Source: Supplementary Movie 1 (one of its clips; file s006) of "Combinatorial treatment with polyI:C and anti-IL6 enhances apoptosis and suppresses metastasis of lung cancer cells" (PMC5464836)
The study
The authors treat human non-small cell lung cancer cell lines with polyI:C, a synthetic double-stranded RNA that is an agonist of the receptor TLR3, and test viability, growth, motility and invasion, alone or combined with an anti-IL6 antibody or STAT3/JAK2 inhibitors.

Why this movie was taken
It is part of the live scratch wound assay. Confluent A549 or NCI-H292 cells in a 96-well plate were scratched with a pin tool, then given PBS (control) or polyI:C at 10 or 50 µg/mL, and imaged in an IncuCyte. Neither the file nor the frames say which cell line or treatment this clip shows. Single panel, greyscale transmitted-light view without a described fluorescent marker; the blue overlay is not explained but is probably the analysis software's mask of the cell-free wound. Field 1.43 x 1.84 mm, scale bar 300 µm. The paper states 30-min intervals over 24 h, but the printed clock runs from day 0, 0:00 to day 1, 12:00.

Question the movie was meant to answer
How do the wound edges and the wound area change over time in this condition?

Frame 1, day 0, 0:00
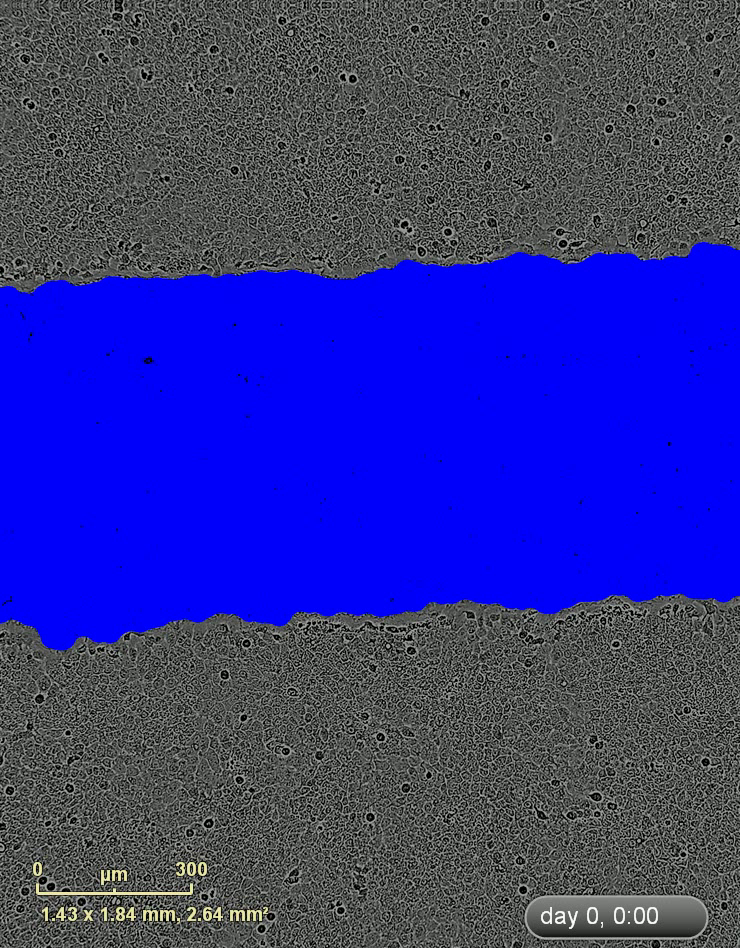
The system is a confluent sheet of human lung cancer cells, either A549 or NCI-H292, which a pin has just cut in two. In epithelial sheets generally, a scratch removes neighbours and contact restraint from the cells along the cut. These cells then polarise toward the open space, push out Rac- and actin-driven lamellipodia, grip the substrate through integrins and pull on followers through cell-cell junctions, while division can add cells behind them. The study asks whether polyI:C, sensed by TLR3, alters this advance, possibly through IL6 and JAK2/STAT3 signalling. This clip could be control or treated, and closure reports migration mixed with proliferation and survival.

At time zero the wound is fully open: about 650 to 690 µm separates two nearly parallel fronts, and the probable wound mask covers roughly a third of the field. Behind both fronts the cells are tightly packed, with scattered round, refractile cells that could be dividing, dying or loosely attached. The margins are only gently scalloped, as expected from mechanical tearing, and no leader-cell fingers project from them. The few specks inside the gap are probably remnants of scraped cells, so closure will have to come almost entirely from the two margins.

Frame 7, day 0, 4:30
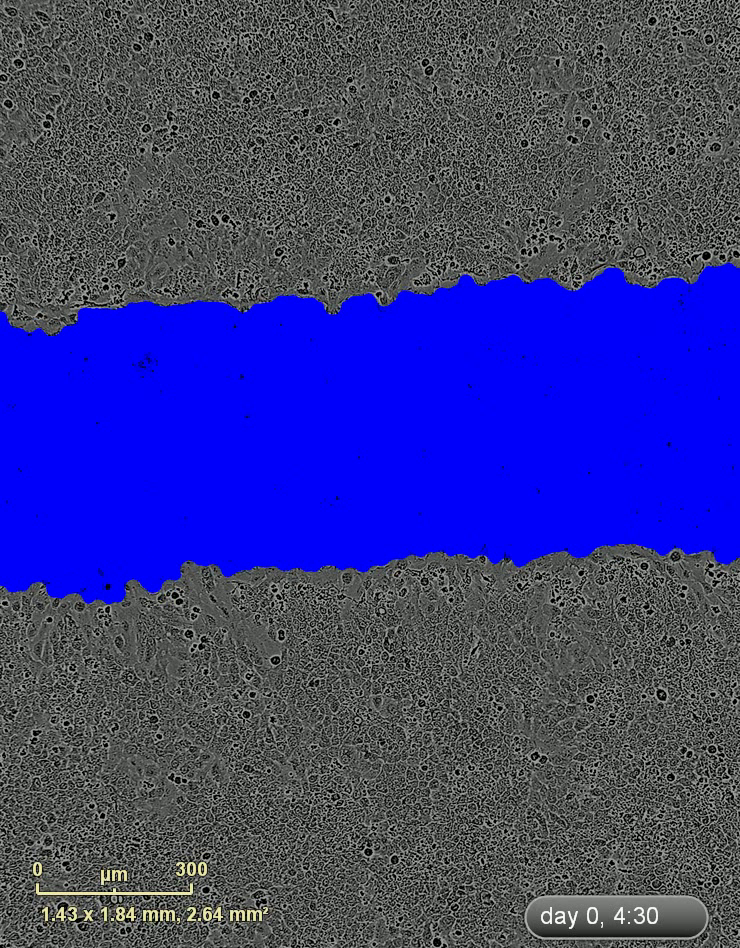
Both fronts have started to migrate within the first 45 minutes, too early for division to matter much, so this closure is probably driven by crawling and spreading. The gap has narrowed by about a fifth, to roughly 525 µm. One front has covered about 90 µm (near 20 µm/h) and the opposite one only about 50 µm, half of it in the first 1.5 hours, so torn edge cells may have respread before slower traction-driven advance took over.

The faster front forms blunt lobes, and flattened, elongated cells up to several rows behind it point into the gap, straight or at a slant. This suggests that polarity and pulling are spreading back from the margin through junctions. The cells still advance as a sheet, without single-cell escape. Refractile cells look more numerous, especially near the margins, but whether they are dividing, dying or detaching is unclear. One remnant in the gap has widened in place from about 20 to 45 µm, perhaps a stranded cell spreading.

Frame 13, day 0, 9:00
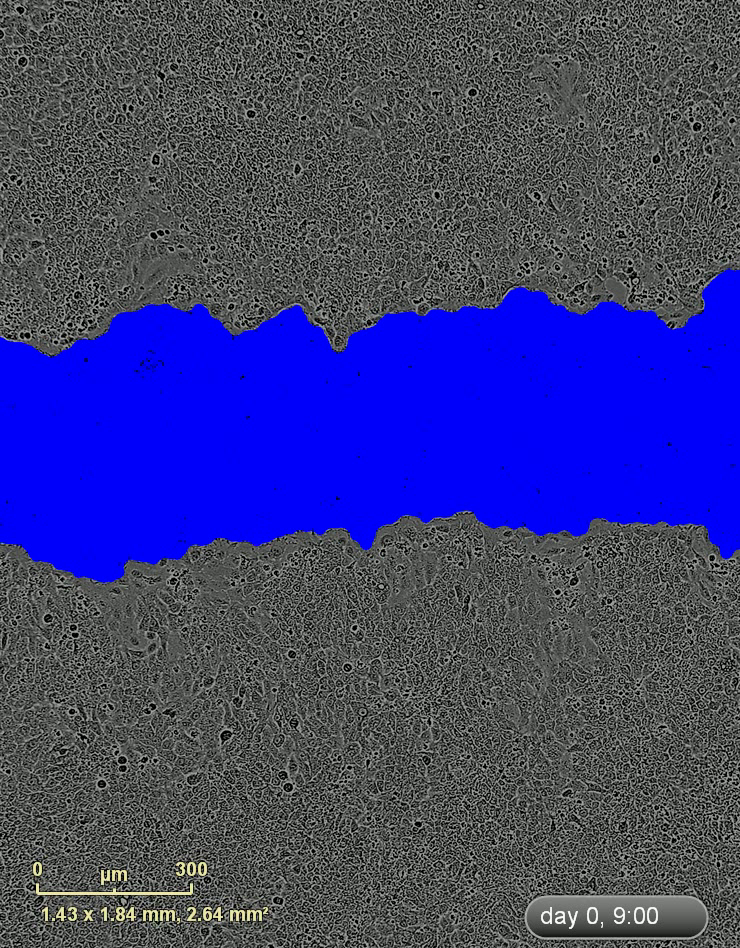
Both sheets keep crawling inward, but more slowly. The gap has narrowed to roughly 440 µm, about a third closed, and each front now averages near 10 µm/h (about 55 µm on the side backed by the elongated cells, 40 µm opposite). That fits an early spreading burst giving way to steadier traction, and the continued coherent advance shows that junctions are holding.

The advance has become uneven. On the slower front, a small group of cells forms a pointed projection that gains about 75 µm while its flanks lag, probably a leader-like group. Farther along this same front, the mouth of a bay narrows between two lobes, and by 8:15 cells seem to have bridged it, leaving a smooth pocket that then shrinks; this could be enclosed bare substrate or a very flat cell. The faster front roughens into lobes around 6:45, then fills the notches between some of them.

Refractile cells near this pocket thin out, arguing against mounting death there, though detached cells could have been lost. The remnant stranded in the gap keeps flattening and widening, to about 60 µm by 6:00 to 7:30, and shows two rounded bodies inside a thin outline. That is spreading by living cells rather than debris: probably one cell that has divided, or two left behind by the pin.

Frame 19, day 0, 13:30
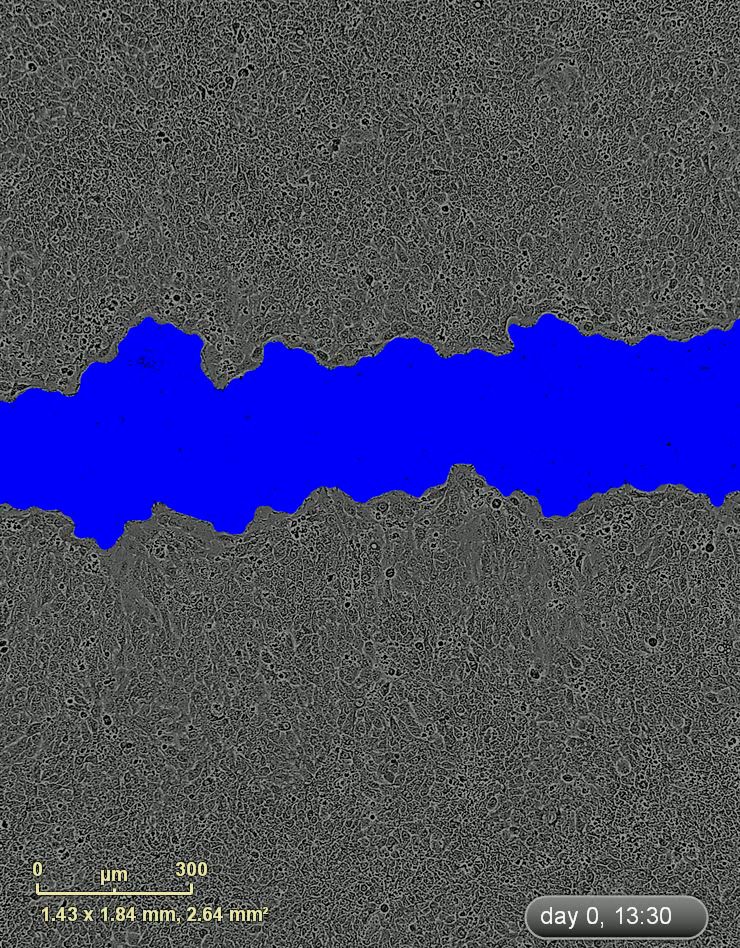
Both sheets are still closing the wound as connected fronts, and advance has picked up rather than continuing to slow. The gap narrows from about 440 to 300 µm, so over half is now closed. Each front covers roughly 70 µm (about 15 µm/h), the formerly slower one having caught up, so the earlier picture of a burst settling into slower traction was too simple.

Leadership is shifting. The pointed group I called leader-like gains only about 35 µm as its neighbours draw level, while another lobe on that front moves about 100 µm. The bay beside this lobe barely advances, giving it a steep flank. On the opposite front, a new point gains about 90 µm ahead of elongated cells pointing into the gap, probably followers pulled through junctions. No cells break away, so cohesion holds. Division could now be adding cells and easing tension behind the margins, but these frames cannot separate it from crawling.

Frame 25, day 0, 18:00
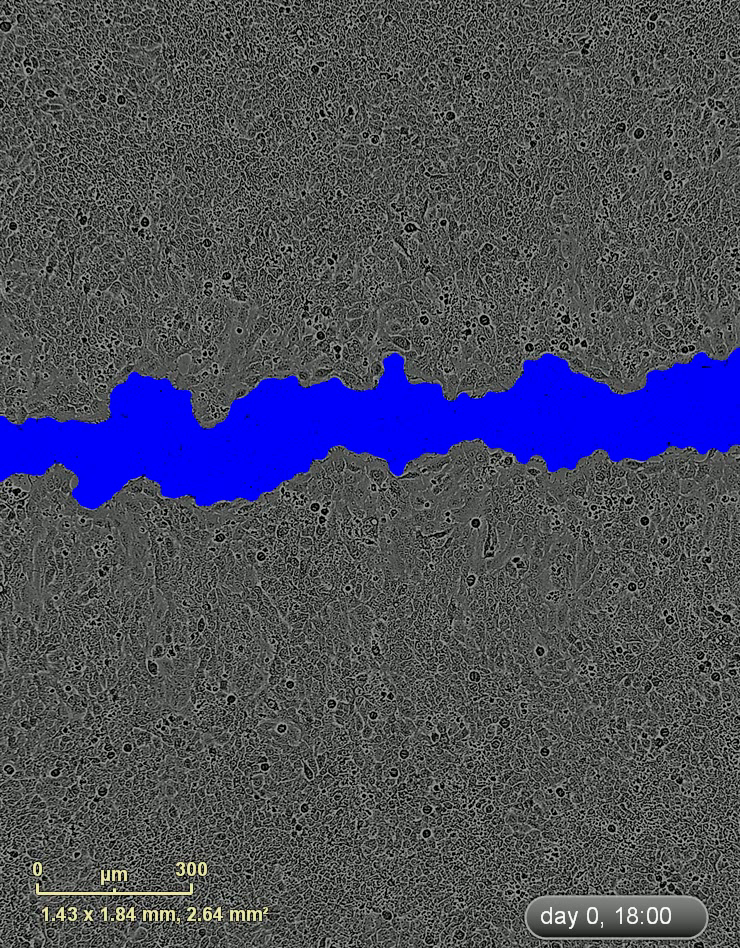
Both sheets keep closing the wound at the same brisk pace, with no clear sign yet of crowding or exhaustion. The gap falls from about 300 to 160 µm, roughly three-quarters closed, with each front advancing about 70 µm (about 15 µm/h). The closest opposing lobes are still some 75 µm apart, so contact inhibition between the two sheets cannot yet be slowing them.

Bays now often outrun points. The point backed by elongated cells gains about 50 µm and blunts, while a neighbouring bay gains about 90 µm. The deep bay beside the steep lobe gains most, over 100 µm, because the front reaches the cell or cells stranded in its mouth. By 15:00 they have joined the sheet with a clear nucleus and a smooth patch behind them, and at 15:45 they cap a hook of open substrate that fills by 17:15. So the remnant was living, and it served as a stepping stone, although lateral spreading and junctional or actin-cable tension could have helped close the hook.

From about 16:30, smooth round cells become more numerous throughout both sheets, and many do not persist at the same place. That favours mitotic rounding, though dying or loosened cells, or focus, could contribute. If they are dividing, proliferation now accompanies crawling.

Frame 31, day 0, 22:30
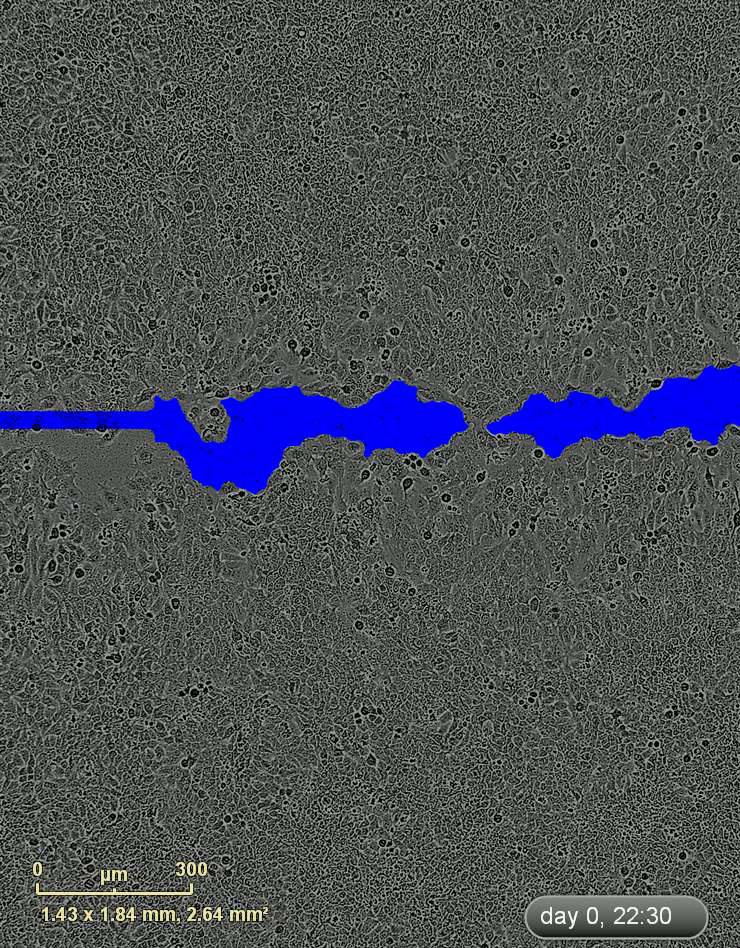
The two sheets keep closing the wound, but at about half their earlier pace. Where both edges are clear, the gap falls from roughly 160 to 100 µm, with almost no gain in the first 45 minutes, and it varies locally: one stretch loses over 100 µm while the widest bay loses only about 35 µm. Crowding or weakening traction could explain this. Contact inhibition cannot explain it everywhere, because most facing cells have not yet met.

The nearest lobes do not hesitate as they approach. Their separation shrinks steadily, from about 75 µm at 18:00 to 55 µm at 19:30 and 30 µm at 21:00, and by 22:30 they appear to touch, splitting the wound into two openings. Nearby, the former steep leading lobe gains only about 25 µm and becomes a knot of rounded, refractile cells; its cells could have lost spreading or be dividing or dying. In patterned epithelial gaps, protruding tips also pause until neighbouring bays catch up (PMC4510701), so its position may contribute.

At the opposite end from the widest opening's neck, the straight strip is a mask error. It crosses textured, probably cell-covered ground and omits smooth, probably bare substrate, so masked area misstates the wound locally.

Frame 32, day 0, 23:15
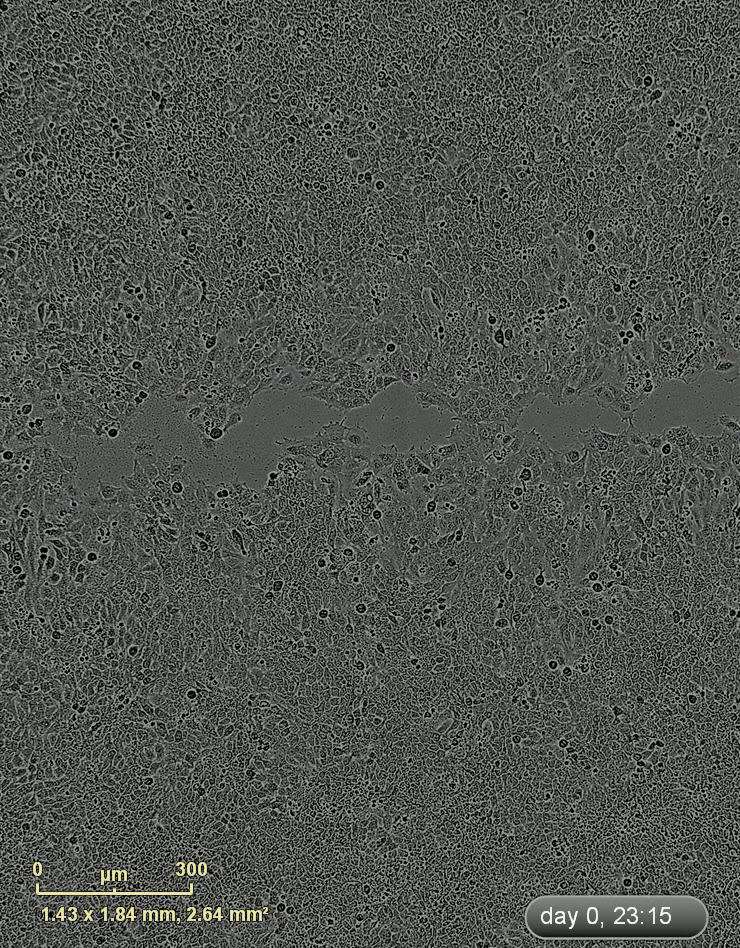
The sheets are zipping together mainly where they are already close, while the deep bays barely move. The first cell bridge has widened from about 40 to 115 µm, supporting real contact between the fronts. A second neck, in the smaller opening, now looks spanned by thin processes, and another narrows from about 60 to 25-30 µm. Probably, short gaps let protrusions touch, form junctions and pull neighbouring cells in from the sides.

The mask is absent here, but the wound is not closed: bare substrate still covers roughly 4% of the field. It confirms that the smooth ground the mask skipped is bare, continuous with the widest bay. It also exposes fine, spiky processes on edge cells, which could be exploratory filopodia or retraction fibres; the mask could have hidden them earlier, so their onset is unknown.

The stalled leading lobe remains a narrow knot ending in a round cell. Refractile cells also persist near the margins in similar numbers, so local death or loosening remains possible alongside division.

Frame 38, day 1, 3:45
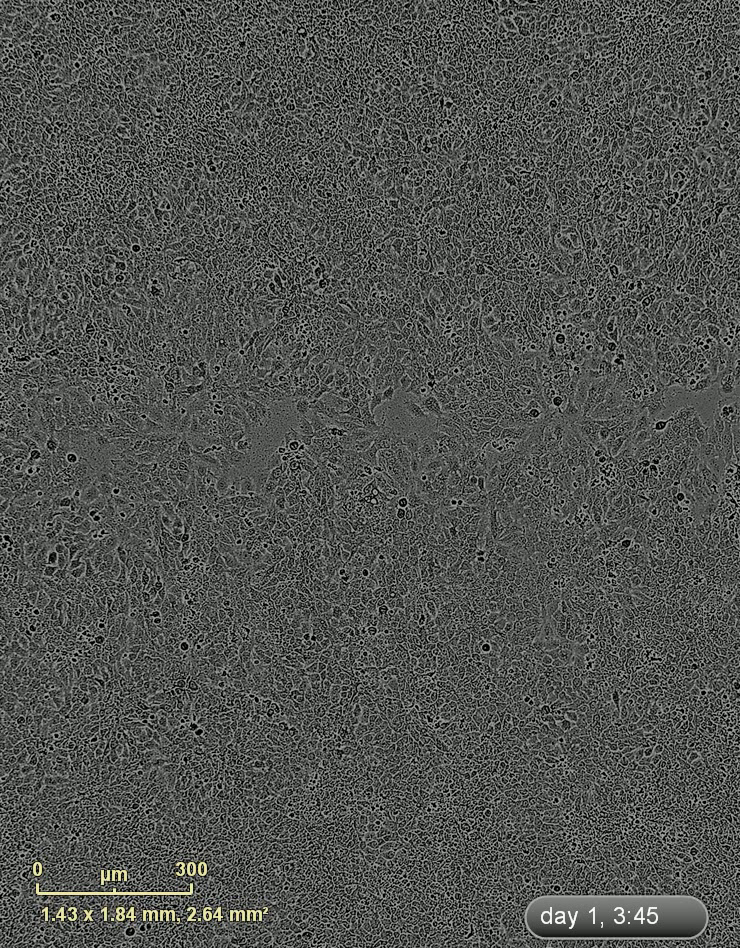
The two sheets have knitted together along most of the wound, and deep bays that had stalled are now filling. The formerly stuck leading lobe has re-spread and reached the opposite front by about 1:30, dividing the widest opening in two. Its rounded state was therefore largely temporary or affected only some cells, though round cells lost from it cannot be excluded.

One smaller opening has closed entirely, leaving stretched cells converging on its site. The remaining irregular pockets are mostly about 50 to 100 µm across and together cover only about 1% of the field, ringed by flat, elongated cells, many pointing inward. That radial arrangement favours crawling by lamellipodia, with actin-cable tension possibly helping, and suggests that reduced traction at 22:30 was local rather than general exhaustion.

Conspicuous round cells thin out by about a third in the sheet on one side of the wound and stay about as common in the other. Mounting death therefore looks unlikely, although detached cells could be lost. At nearly 28 h the sheet is still not fully sealed.

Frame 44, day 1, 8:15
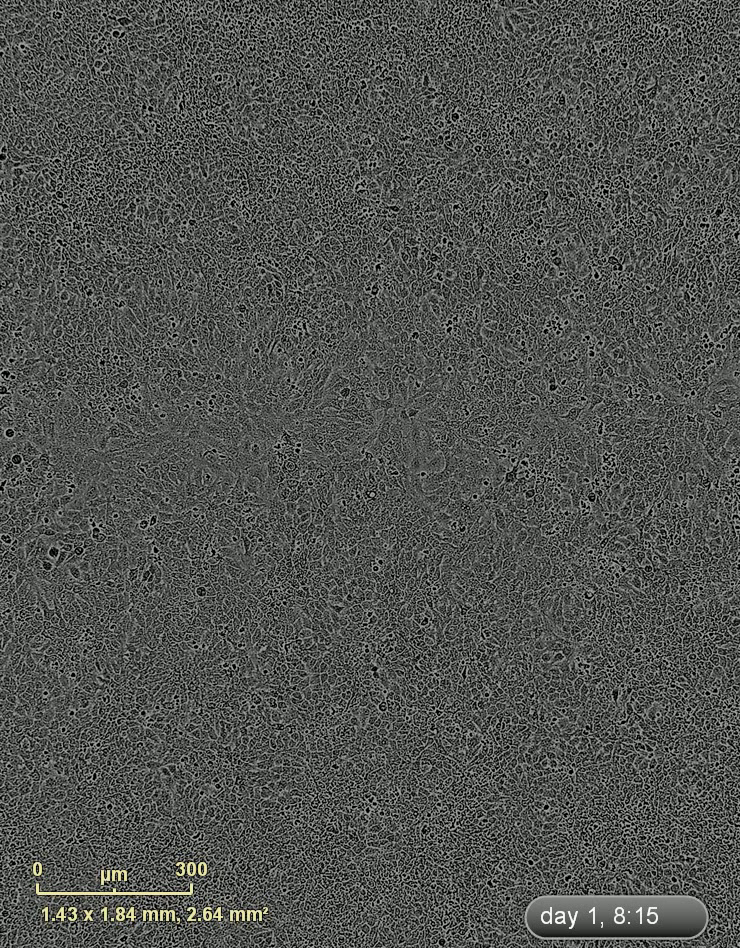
The sheets have now essentially sealed the wound, a little over 32 h after scratching. The edge pocket shrinks to slivers by about 5:15 and is filled by 6:00. The two more central pockets fill progressively as flat cells extend into them, and by 8:15 no clear bare substrate remains, though a few smooth patches could be very thin cells or tiny gaps. Pockets 50 to 100 µm wide vanish within hours, so traction had not failed.

Cells converge in rosettes on the last closing points, supporting crawling from all sides; a contractile actin ring could help but cannot be seen. Cells along the seam remain broader and more stretched than the tightly packed cells farther back, so continuity has returned before normal density.

Isolated round cells change place between frames, and an occasional touching pair fits division. Small refractile clusters persist beside the seam, probably debris or dying cells, without spreading into general loss.

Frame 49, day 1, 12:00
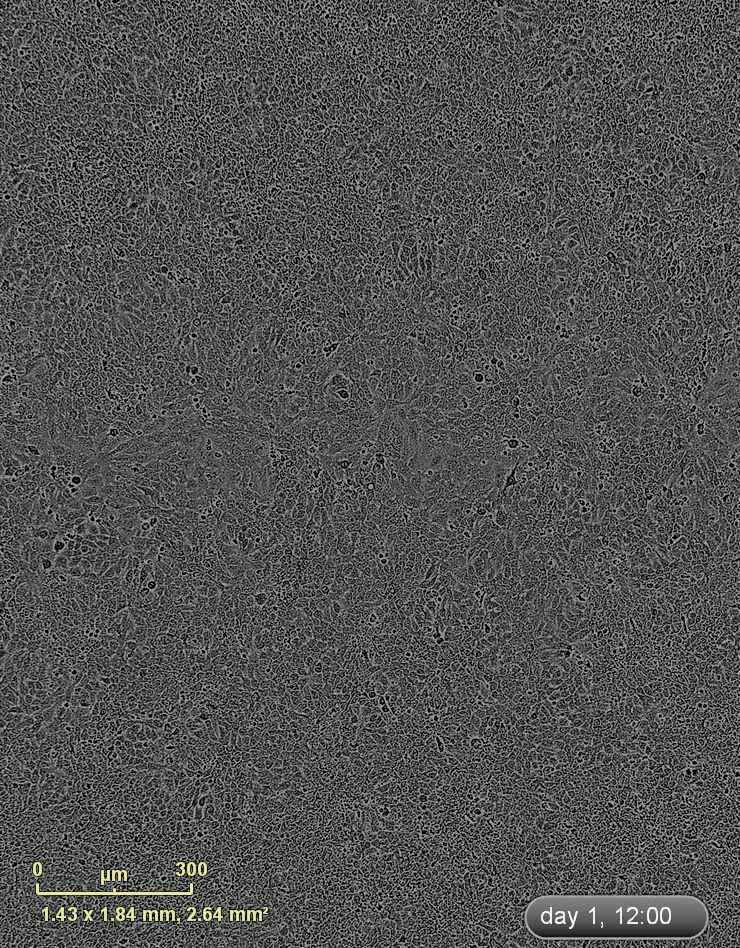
The sheets stay sealed, and the tissue has moved from closing the wound to slowly remodelling the seam. No gap reopens in nearly four hours, so the joined cells hold under whatever tension remains, probably through new cell-cell junctions, though these cannot be seen directly. The dark, pinched point at the central rosette disappears as its smooth patches become textured, consistent with very thin cells there thickening or being crowded by neighbours. Other rosettes still mark where cells converged, and seam cells remain broader than those behind, so density is not yet restored.

Round cells keep appearing and disappearing across the sheet, which fits continuing division, though some could be dying. Beside one end of the seam, a patch roughly 150 µm wide keeps the unusually distinct cell borders it had before the wound sealed, around two persistent dark, rounded cells. It neither spreads nor fades away, perhaps a small area of loosened or stressed cells. A separate spindle-shaped cell with two processes, over 800 µm away along the seam, stays almost in place beside a refractile cluster and may be stressed or dying.

This condition permits complete closure, but without a labelled, matched control it cannot show whether polyI:C was present or altered the speed.

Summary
Scratching frees cells at the cut from contact with neighbours. In epithelia generally, these cells then extend lamellipodia, grip the substrate and pull on followers through junctions. Here, two sheets of lung cancer cells start about 650-690 µm apart and crawl inward from the first 45 minutes. Their advance slows after 4:30, then recovers to about 15 µm/h per front from 9:00 to 18:00, as leading lobes change and bays catch up. No cells visibly break away, so cohesion persists; one remnant left in the gap spreads as living cells and is taken into the advancing sheet by 15:00.

After 18:00 closure slows and becomes local. Opposing lobes meet by about 22:30, and the contact widens by 23:15. By day 1, 3:45, flat cells point into the remaining pockets, probably filling them by crawling, perhaps helped by actin-cable tension. The wound is essentially sealed by day 1, 8:15 and stays closed to 12:00, while seam cells remain broader than those behind. Rounding cells probably include dividing ones, so closure may combine migration with proliferation.

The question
The movie clearly shows the course of closure. The gap narrows from about 650-690 µm (0:00) to 430-440 µm (9:00), 300 µm (13:30), 160 µm (18:00) and roughly 100 µm (22:30). The fronts begin almost straight, become lobed, touch, and leave pockets that disappear by about day 1, 8:15. Open area falls from about 37% of the field to 23% (9:00), 16% (13:30) and 9% (18:00), then, judged from bare texture, to about 4% (23:15) and 1% (day 1, 3:45). At 22:30 the mask misses bare substrate and crosses cells, and from 23:15 it is absent despite open gaps, so mask-based late areas would be wrong.

Two other 36-hour clips of similar appearance start with 35-38% open. One closes on nearly the same schedule (8% open at 18:00); the other is slower (about 18%) and still clearly open at day 1, 12:00. This clip therefore behaves like the fast one, but none is labelled, so cell line, treatment and any polyI:C effect cannot be determined from it.

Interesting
First, closure changes from broad front advance to local bridging and radial filling, leaving rosettes along the seam. Small gaps may recruit crawling from all sides, or an actin ring; in other epithelia the two are coupled and depend on edge curvature (PMC4510701). The sequence is clear; the mechanism is uncertain. Live actin and myosin imaging, with Rac/Arp2/3 or myosin inhibition and laser cutting of the pocket rim, would separate them.

Second, one leading lobe stalls as a knot of round cells near 22:30, then spreads across by about day 1, 1:30. The recovery is fairly clear, but mitosis, lost adhesion, replacement by followers or a geometric pause of a protruding tip could explain it. Nuclear, cell-cycle and membrane labels with single-cell tracking would tell.

Third, a patch of unusually distinct cell borders around dark, rounded cells beside the seam persists from late day 0, before sealing, to the end without spreading. Local death, extrusion or loosened junctions could cause this; my confidence is low. Caspase and membrane-integrity dyes, E-cadherin imaging and matched PBS and polyI:C wells would test the cause and any link to TLR3.

